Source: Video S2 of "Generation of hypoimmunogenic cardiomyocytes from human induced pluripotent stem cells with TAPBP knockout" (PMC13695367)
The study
The authors use CRISPR-Cas9 to disrupt TAPBP in the human hiPSC line FfI14. TAPBP encodes tapasin, a chaperone that helps load HLA class I molecules, which T cells recognise on foreign cells. The edited and control hiPSCs are differentiated into cardiomyocytes, with metabolic selection in lactate medium without glucose or glutamine, and the two are compared.

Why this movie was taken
It is part of the basic description of the cardiomyocytes, recording the morphology and mechanical behaviour of the cultured cells. It is a single greyscale field that looks like transmitted light, with no fluorescent marker evident and no drug mentioned for this recording. The file has 1499 frames, many of them repeats (about 462 distinct). Frame interval, real duration and scale are not given, and no clock or scale bar is visible in the frames supplied.

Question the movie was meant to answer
What do the cultured cells look like, and what movement, if any, do they show over the recording?

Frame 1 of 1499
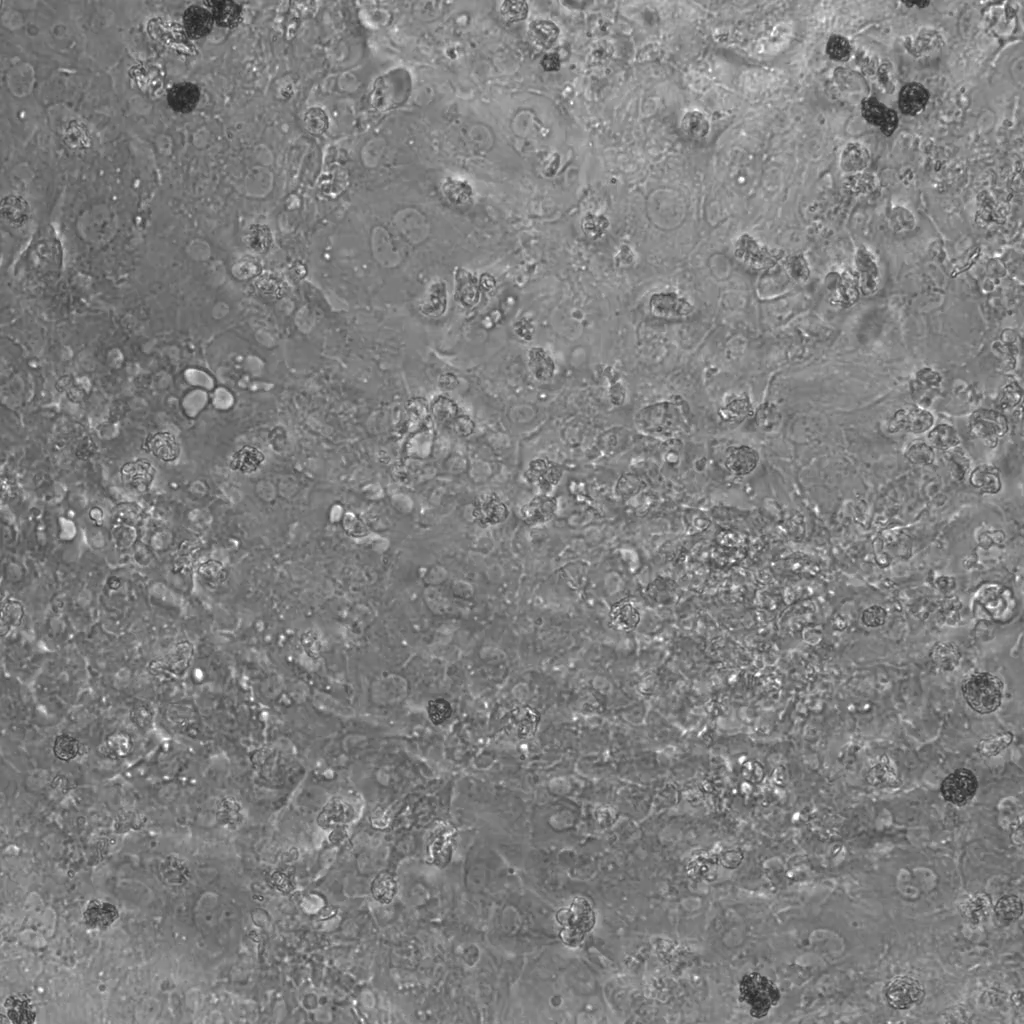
The cells form a nearly continuous, flattened sheet of hiPSC-derived cardiomyocytes, probably the TAPBP-knockout line, although nothing in the frame confirms the genotype. Smooth oval nuclei lie within broad, thin cytoplasm, some in close pairs that could be binucleate cells or neighbours whose borders are too faint to see. Below the centre, the sheet becomes more granular and crowded, probably where cells are thicker or overlap.

Many rounded, coarsely granular bodies dot the layer, the darkest of them compact and strongly light-scattering. They are probably dying cells and remnants; lactate selection starves cells that depend on glucose and glutamine, while cardiomyocytes can oxidise lactate, but handling or replating losses would look similar.

In cardiomyocytes generally, an action potential admits calcium, which triggers further release from the sarcoplasmic reticulum and lets myosin pull on actin in the sarcomeres; gap junctions spread the excitation so that neighbours contract together. Tapasin acts elsewhere, helping load peptide onto HLA class I in the endoplasmic reticulum, so its loss need not disturb this machinery. The recording can test whether the sheet moves, and whether it does so rhythmically and together. One still frame establishes an attached culture, but neither sarcomeres nor contractile state can be read from it.

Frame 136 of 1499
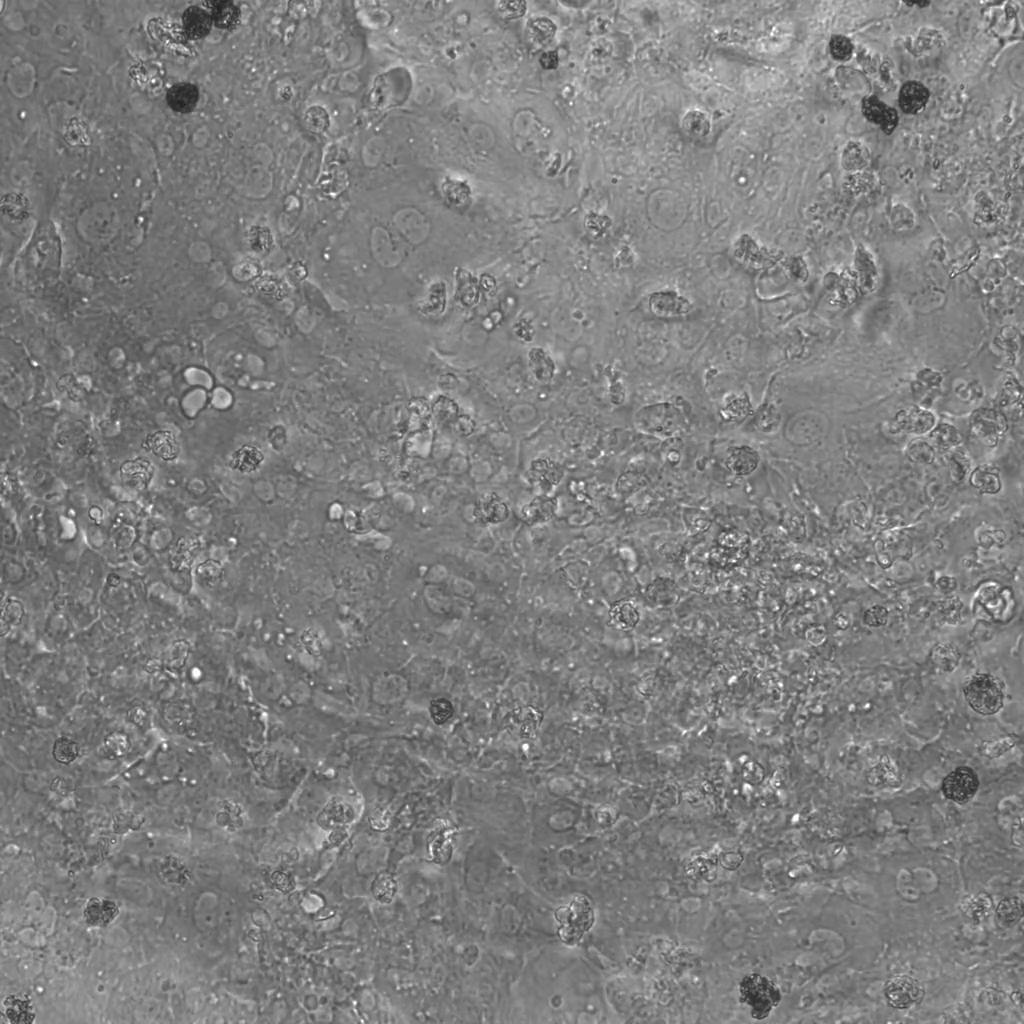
The sheet is now relaxed, having finished a contraction that was already under way when the recording opened. Shortening still grew over roughly the first 20 to 40 frames, was held to about frame 95 and was released by about frame 125. Bodies attached near the right side and the dark cluster near the lower edge move by only a small fraction of a nuclear width, and in different directions, whereas stage drift would carry all of them together. Two dark bodies at lower left had been drawn apart by about 5% of their present spacing, so cells there were stretched while cells elsewhere shortened.

A held shortening followed by a quicker release suits sarcomeres kept active through a long action potential plateau until calcium falls, though neither voltage nor calcium is measured. The nucleus right of centre is also more sharply outlined, probably because cell height or focus changed, but a focus change alone would not move neighbouring bodies in opposite directions. One release cannot give a rhythm. The sheet keeps its arrangement, and nearly all the presumed dying bodies stay attached, with no obvious division or migration.

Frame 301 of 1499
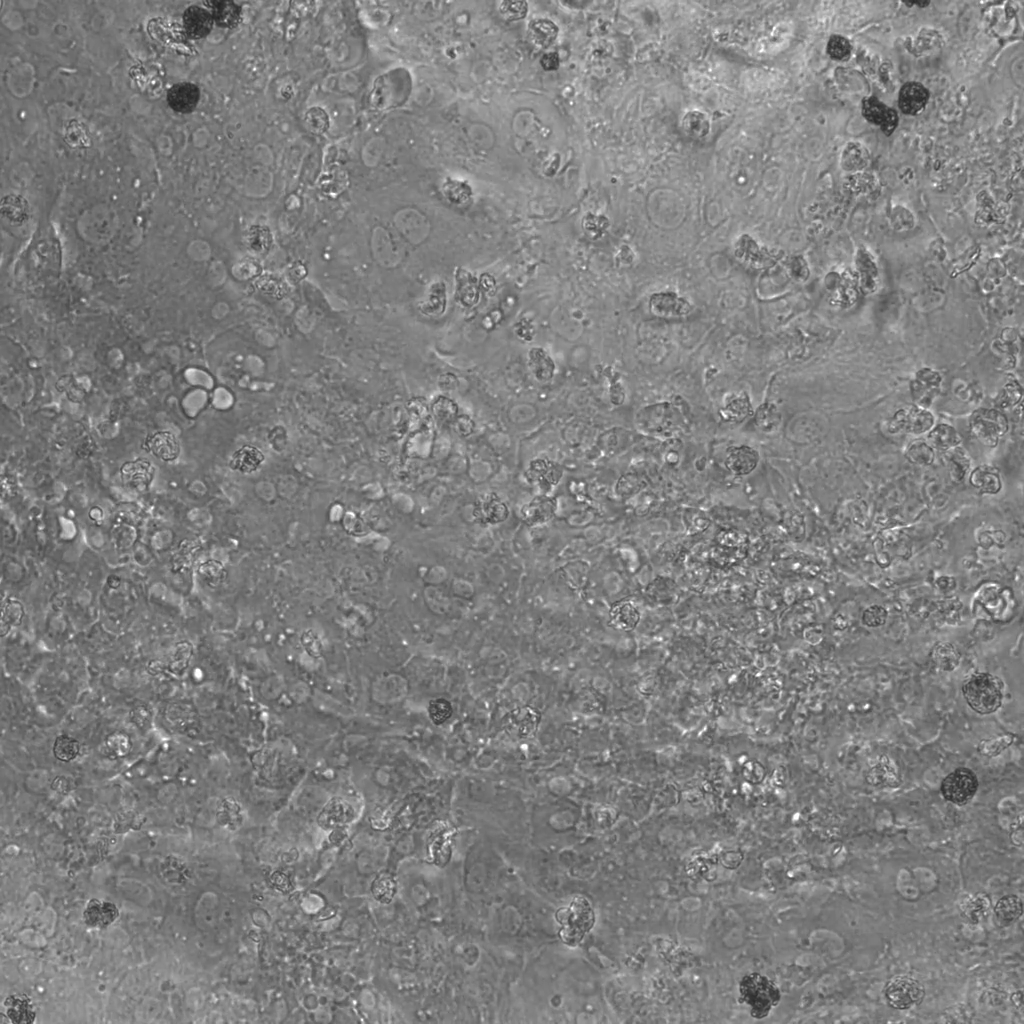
The sheet is contracting again after a quiet spell, which strengthens the case for cardiomyocyte beating. It stays at rest until about frame 292, starts to move by frame 295 and has covered about half of its shortening by frame 301. Bodies attached near its left and right sides move slightly inward, toward each other, and the dark cluster near the lower edge also shifts a little. The two dark bodies at lower left separate by about 2% of their spacing. This reverses the earlier shift, so that shift was relaxation rather than active stretching, with frame 1 caught in a shortened state.

Most of the moving parts of the sheet start within a few frames of one another. That near-synchrony is what electrical coupling through gap junctions would produce, followed by sarcomere shortening that also pulls on neighbours mechanically. The nucleus right of centre loses its crisp outline again, while some cell outlines at lower left sharpen, probably because the strain alters cell height; a slight focus change could contribute. A single onset gives no rate. The cells keep their arrangement, which argues against migration.

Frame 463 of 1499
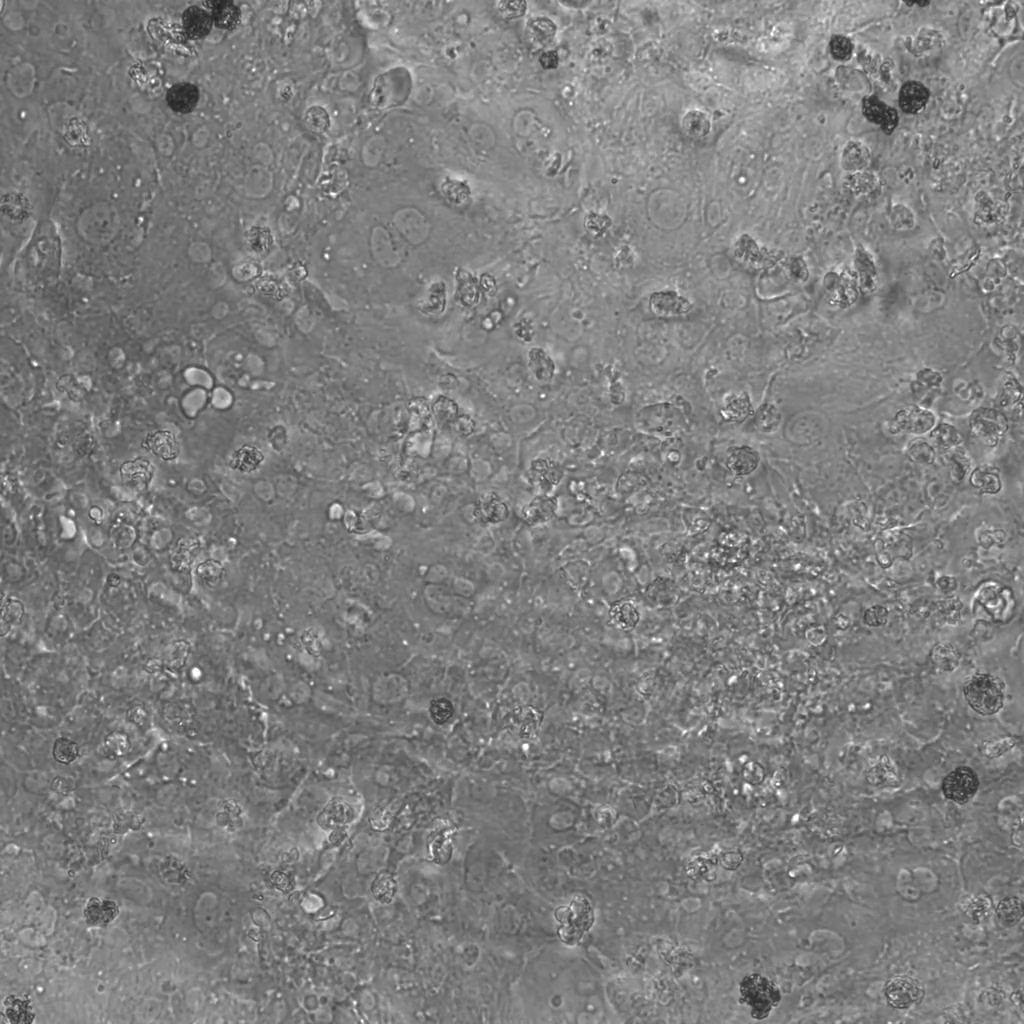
The sheet has relaxed again, completing one shorten-and-release sequence, and most of this interval was spent contracted rather than at rest. Shortening kept growing to about frame 320 to 330, was held to about frame 397 and was released by about frame 427, so the sheet stayed at least half shortened for roughly 117 frames. At the peak the two dark bodies at lower left stood about 5% farther apart than at rest, and the dark cluster near the lower edge was displaced too; both are now back in place.

During the held phase the strain changes shape: the large dark body near the right side swings from inward to outward before it returns. Cells there are probably being pulled by different neighbours as tension shifts within the coupled sheet. In cardiomyocytes, calcium entry during the action potential plateau prolongs contraction; relaxation follows as calcium is pumped back into the sarcoplasmic reticulum and expelled, cross-bridges detach, and elastic elements such as titin help restore length. The return to nearly the same arrangement is not what crawling cells would show. With one full beat, its regularity remains open.

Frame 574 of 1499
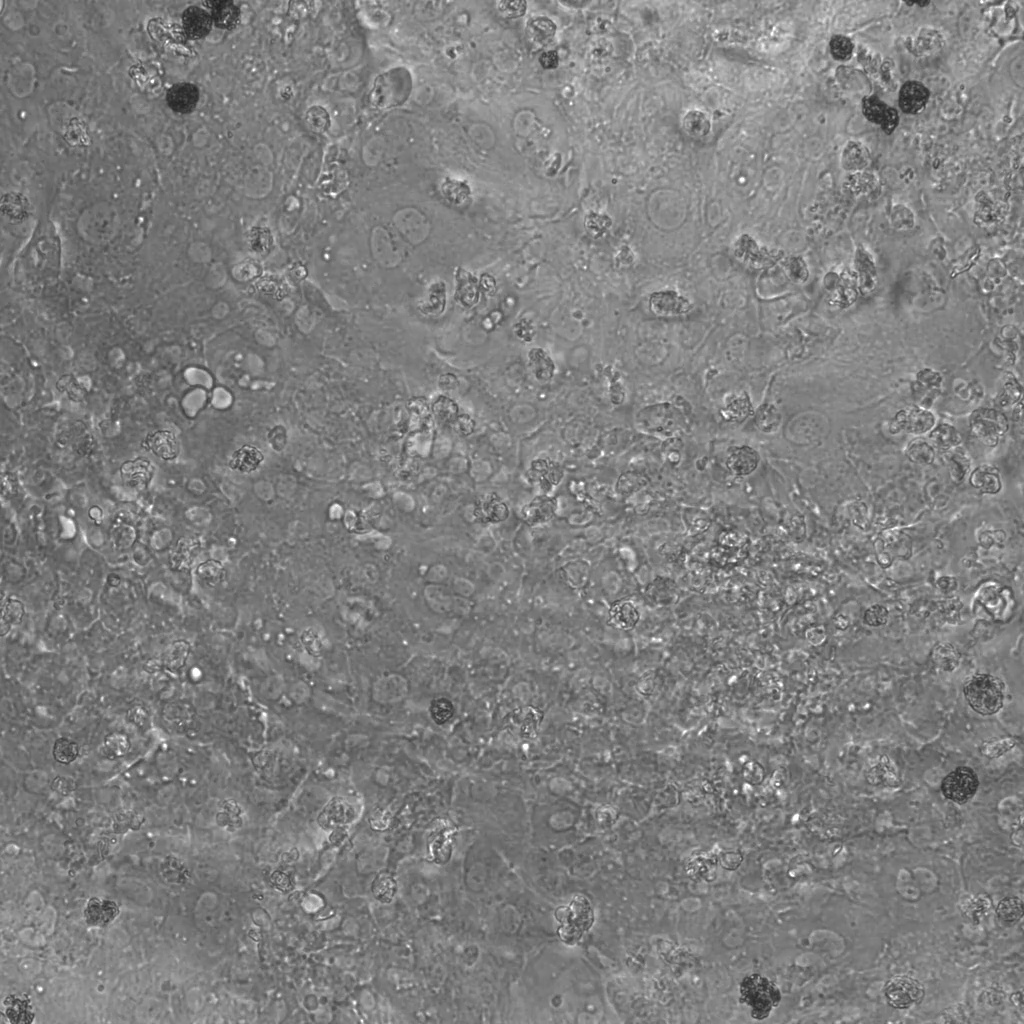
The sheet is mostly at rest in its extended state, with no further contraction visible at the moments sampled. Bodies attached near its left and right sides keep the positions they reached by frame 463 to within about a pixel, and the nucleus right of centre stays crisp. Returning to this same arrangement and holding it supports reading it as the relaxed length, and frames 1 and 301 as the shortened departures from it.

In beating cardiomyocytes, this phase corresponds to diastole: cytosolic calcium is low, troponin and tropomyosin block most myosin binding to actin, and the cells wait for the next depolarisation. A brief beat between sampled moments could still be missed, so this quiet spell cannot be taken as a measured pause or an arrest. The presumed dying bodies remain attached and the nuclei keep their places, so neither detachment nor migration is reshaping the culture.

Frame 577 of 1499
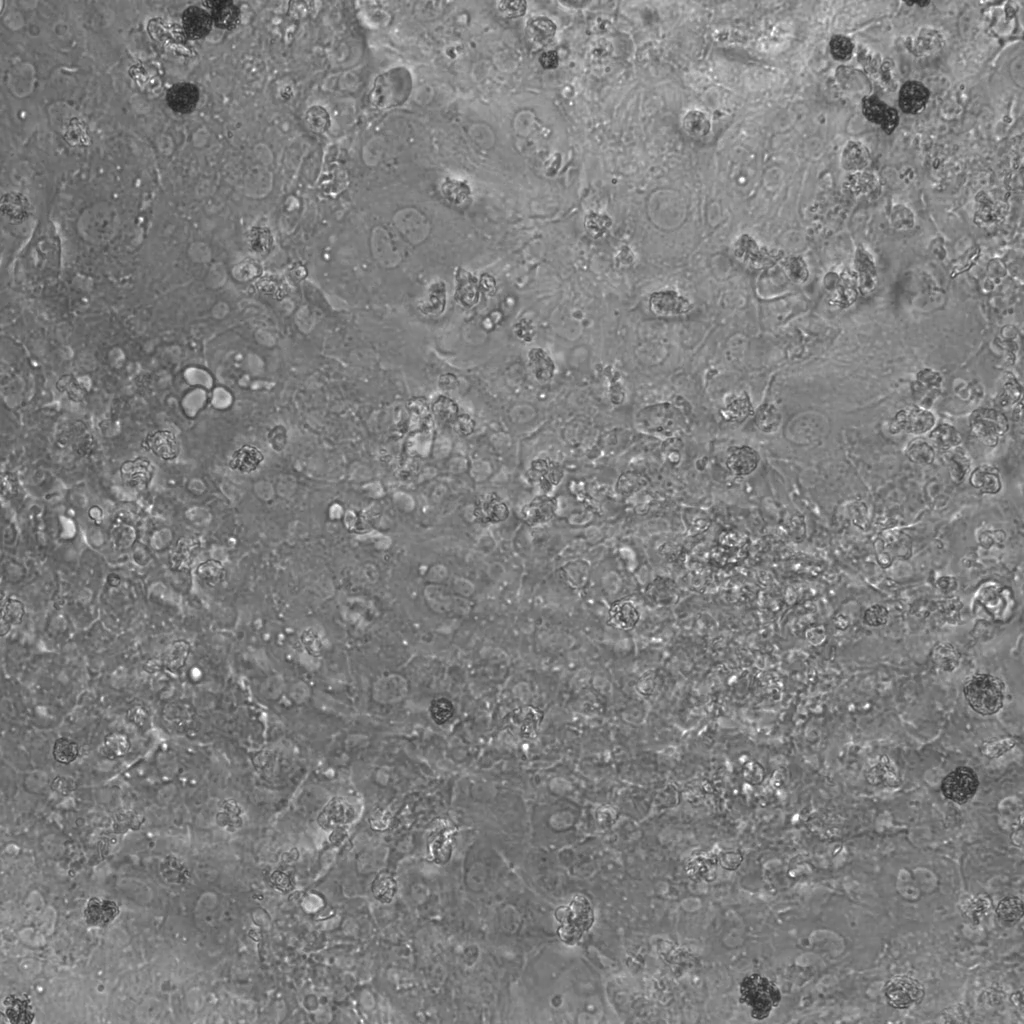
The sheet stays relaxed, with no contraction visible across these three frames. The attached bodies and fine cell borders at lower left, the bodies near the right side and the crisp nucleus right of centre all keep their places and outlines. With sarcomeres at resting length, adhesion to the dish and to neighbouring cells would be enough to hold this arrangement. An unchanged outline could also mean steady, low-level tension, which this view cannot distinguish from full relaxation.

The interval is very short and the file repeats many frames, so it may contain only one or two distinct moments. It therefore extends the quiet spell only slightly and says nothing new about beat rate, regularity or any effect of losing tapasin.

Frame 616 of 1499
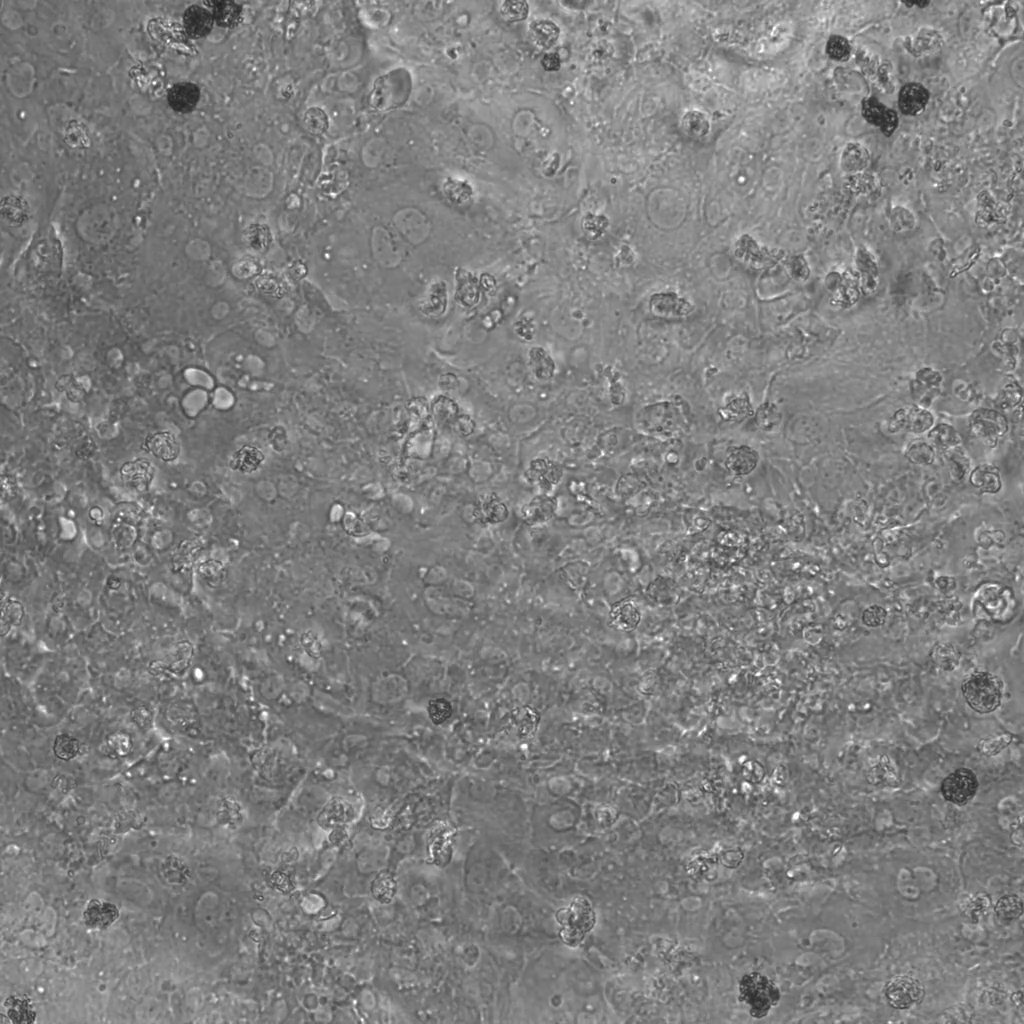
The sheet is contracting again, ending the quiet spell. It holds its resting arrangement through about frame 602, starts to move by frame 605 and is most of the way to its shortened state by frame 616, so onset takes only about a dozen frames. Attached bodies near the upper left and right sides move inward by a small fraction of a nuclear width, the dark cluster near the lower edge moves as well, and the nucleus right of centre blurs again. This repeats the pattern at frame 301, which is hard to explain by drift or crawling, though focus may contribute to the blurring.

The strain is uneven: at lower left, two dark bodies move apart, one up the sheet and one down, lengthening the gap between them by about 3%. Cells there may be stretched passively by stronger-pulling neighbours, as expected if sarcomere content, alignment or adhesion varies; that cause is a guess. A second similar onset about 310 frames after the last strengthens the case for beating, but two onsets cannot show regularity, and no frame interval is known.

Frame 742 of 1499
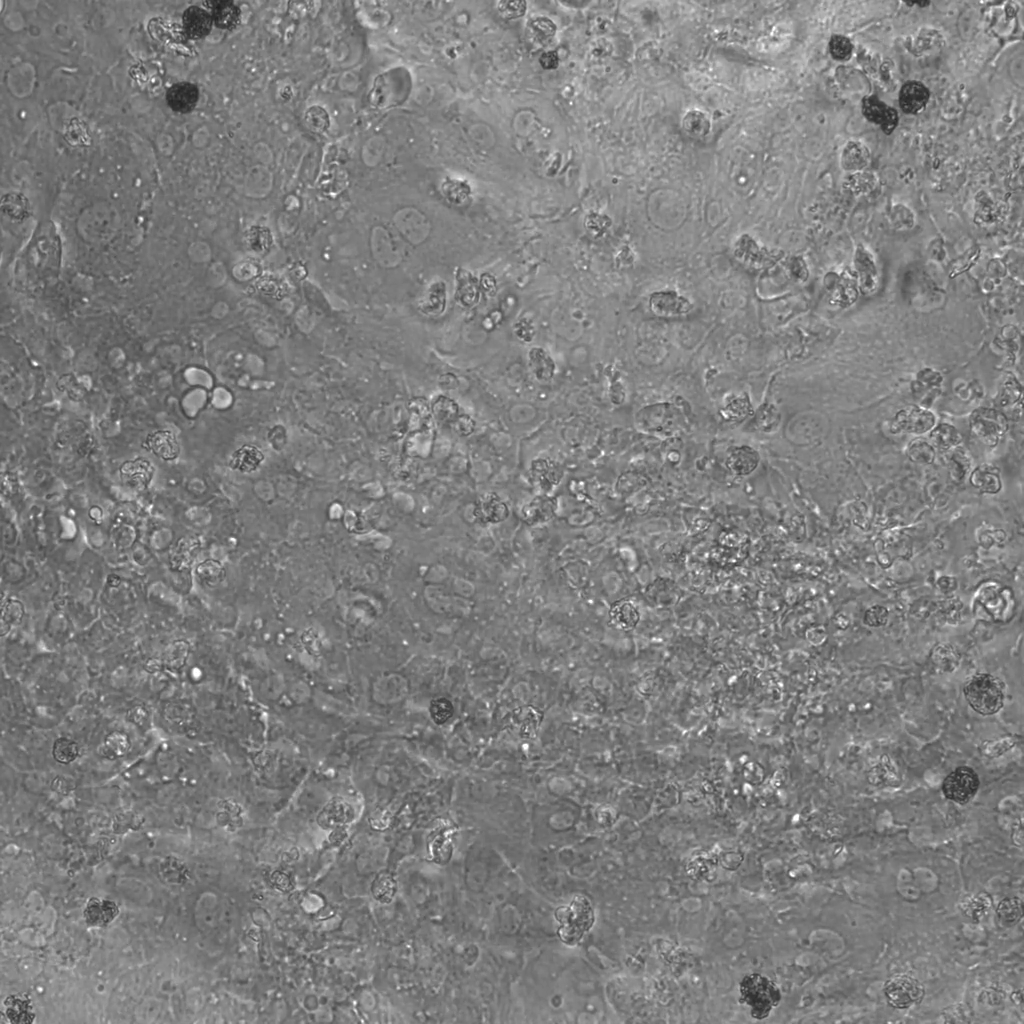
The sheet has just relaxed, completing a second shorten-and-release sequence like the one around frame 301. It did not let go early: shortening was complete by about frame 640 and was held to about frame 712, and most of the release ran from there to about frame 740, so the sheet has only now come back to its extended arrangement. Near frame 658 the sheet was close to its strongest strain.

At lower left, the two dark bodies separated further, to about 5% beyond their resting gap, then moved back together as the sheet released. That reversal supports the guess that cells there were stretched by stronger-pulling neighbours and recoiled once the pull stopped, with the cytoskeleton and cell junctions probably acting as the springs. It also weakens a focus-only explanation, since focus would not readily shift neighbouring bodies in opposite directions and then restore them.

As in the previous beat, the large dark body near the right side swung outward late in the contraction before settling, so the redistribution of strain recurs from beat to beat. Rapid onset, a long hold of about 120 frames and a slower release fit cardiomyocyte beating, probably with calcium kept high through a long action potential plateau.

